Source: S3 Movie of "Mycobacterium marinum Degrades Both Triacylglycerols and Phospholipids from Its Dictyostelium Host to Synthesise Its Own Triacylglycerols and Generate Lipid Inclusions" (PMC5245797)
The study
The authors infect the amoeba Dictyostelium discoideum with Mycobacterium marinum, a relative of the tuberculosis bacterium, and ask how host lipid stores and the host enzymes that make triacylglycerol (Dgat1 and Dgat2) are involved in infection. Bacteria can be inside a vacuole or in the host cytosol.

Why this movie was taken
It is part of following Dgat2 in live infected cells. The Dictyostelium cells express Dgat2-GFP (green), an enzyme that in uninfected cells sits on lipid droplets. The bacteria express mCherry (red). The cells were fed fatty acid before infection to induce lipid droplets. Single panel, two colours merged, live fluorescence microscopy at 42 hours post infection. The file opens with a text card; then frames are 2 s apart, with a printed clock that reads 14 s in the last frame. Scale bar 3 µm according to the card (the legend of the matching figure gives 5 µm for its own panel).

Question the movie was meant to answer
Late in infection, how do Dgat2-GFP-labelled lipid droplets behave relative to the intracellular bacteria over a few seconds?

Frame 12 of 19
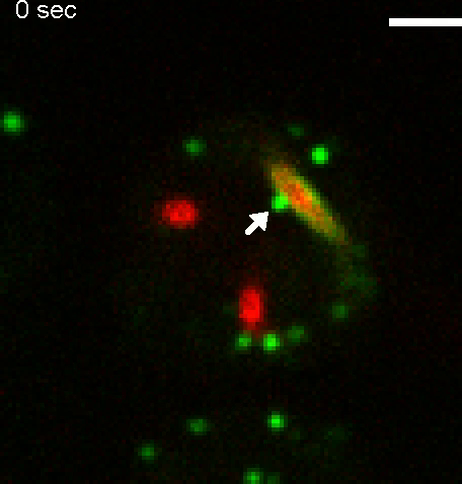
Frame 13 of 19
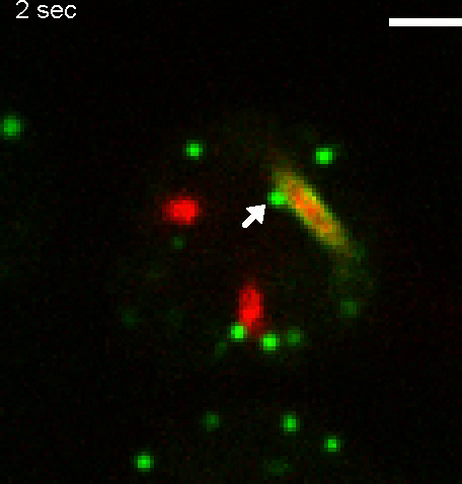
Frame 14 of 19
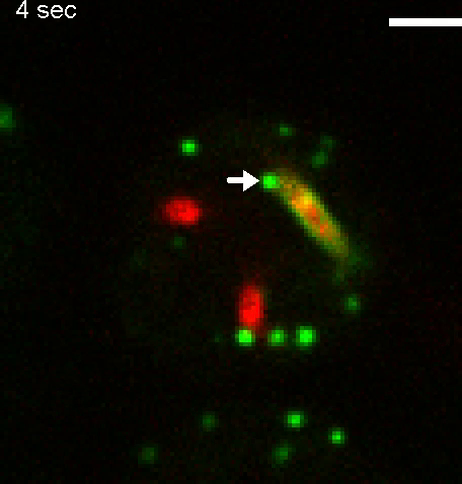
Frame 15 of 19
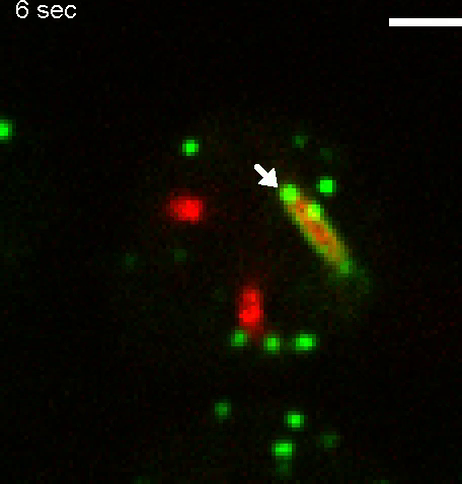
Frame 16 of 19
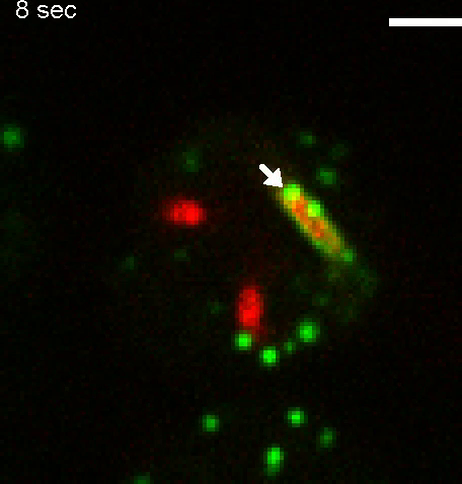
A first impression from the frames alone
The droplet circles a bacterium that is already coated and does not visibly dissolve into it. Seen: Dgat2-GFP covers the rod at 0 s. The arrowed droplet stays compact while its contact moves from the side, to a pole, and across to the opposite flank. It fades at 12 s, and a compact body appears at 14 s on the flank of first contact. The coat gains no obvious Dgat2. Inference: a droplet may be able to roll or slide on a coated surface for seconds without fusing, as if the coat were fluid or the droplet held by a mobile tether. The coat would then have formed earlier or by another route. The card calls this coalescence, but these frames fit reversible docking at least as well. The identity of the body at 14 s is not certain.

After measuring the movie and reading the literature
Fat droplet skirts a coated bacterium; merging unproven
In one movie of one bacterium, a host fat droplet moves around one end of a bacterium already wrapped in the droplet enzyme Dgat2, stays compact for 10 seconds and then fades while leaving a dim trace, which is not enough to show either a merger or a full lap around the bacterium.

First, the limits. This is one droplet on one bacterium in one single-plane movie of eight time points; 0 of 2 other movies opened contain a coated rod. Contact, oil transfer and depth cannot be tested.

The question is whether a Dgat2-GFP droplet merges into a bacterium's Dgat2 coat, as the card says, or only docks. The coat is there from 0 s, in 8 of 8 frames, and the figure legend says so too. This clip therefore cannot show how the coat first formed.

The first reader's path is mostly right. In the moving rod's frame, the arrowed body goes from the side (0 s) to the pole (4 s) to the opposite flank (8-10 s), compact in 6 of 6 frames. Two alignments give the same order. The rod pivots, and two of the body's lab-frame steps are longer than 90% of free-droplet steps, so its identity and its contact are assumed. Rolling, sliding and passing over the rod cannot be separated.

The claimed return to the first flank is not supported. At 12 and 14 s a dim maximum stays at the last contact site, brighter than all 28 other coat maxima measured earlier, about 1 µm from a fixed second spot. A body on the first flank coexists with it at 14 s. That body is the brighter of the two, so a return is not excluded.

Does the coat gain Dgat2? Far from the droplet, +4% with a frame SD of 6%, where full transfer should add perhaps 10-20%. That is a weak test with clipped droplets. Near the last site green stays above its earlier level, as either a partial merger or a droplet just out of focus would leave it. In-plane green falls by about 2,000 units as the droplet fades, which favours leaving the slice. The second spot stays bright at 12 s, which speaks against a shift of the whole plane, but one droplet can move in depth alone: bright free droplets halve or vanish in 7 of 27 two-second steps.

The paper says droplets are attached in S2 and 'seemed to coalesce' here; it plots no intensities and its panel stops at 12 s. Transient droplet contacts are known with mitochondria (abstract).

Verdict: coalescence is neither shown nor excluded; docking is somewhat favoured; the full circle is overstated. The modest point is that the merging step rests on one droplet fading in one plane. A fast z-stack with an oil dye would settle it.

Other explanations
1. Coalescence beginning at 10-12 s (the authors' reading): 0.3. For: fades at the contact site and leaves raised green. Against: no clear distal rise, in-plane total falls. Two frames are too few.
2. Rolling or sliding on a fluid coat or mobile tether and return to the first flank: 0.1 to 0.15, partly overlapping the best explanation. For: ordered path; bright body at 14 s. Against: old-site maximum persists at constant spacing; rod pivots; no depth.
3. Chance passage or exchange of droplet identity between frames: 0.1. For: two lab-frame steps larger than 90% of free steps; droplets blink. Against: six successive frames beside or over the rod.
4. Display artefact for the motion: below 0.05. Clipping does make the budget a lower bound.

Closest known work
PMC5245797 (opened): the same event, read as coalescence; what is left is the measured path, the residue at the last site and the lack of a matching coat gain. PMC10582609 (opened at keywords; only its abstract was returned): reversible, intermittent droplet-mitochondrion interactions by live single-particle tracking; same kind of transient contact, different partner, no coat. PMC9996354 (opened at keywords): droplet-phagosome association in mycobacterial infection, no such motion in passages read. PMC11552500 (opened at keywords): only references returned. PMC8908909 (not opened): review of droplet contact sites. Barisch 2015 was not found by search, so prior report there is unchecked.

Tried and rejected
Return of the same droplet to first flank: not supported but not excluded. Whole-plane defocus at 12 s: weakened by the bright second spot. Refuting coalescence from a flat coat: underpowered. Two alignments: same order, but polar intensities depend on the choice. S2 droplet track: failed, not used. S2 as replicate: no coated rod.

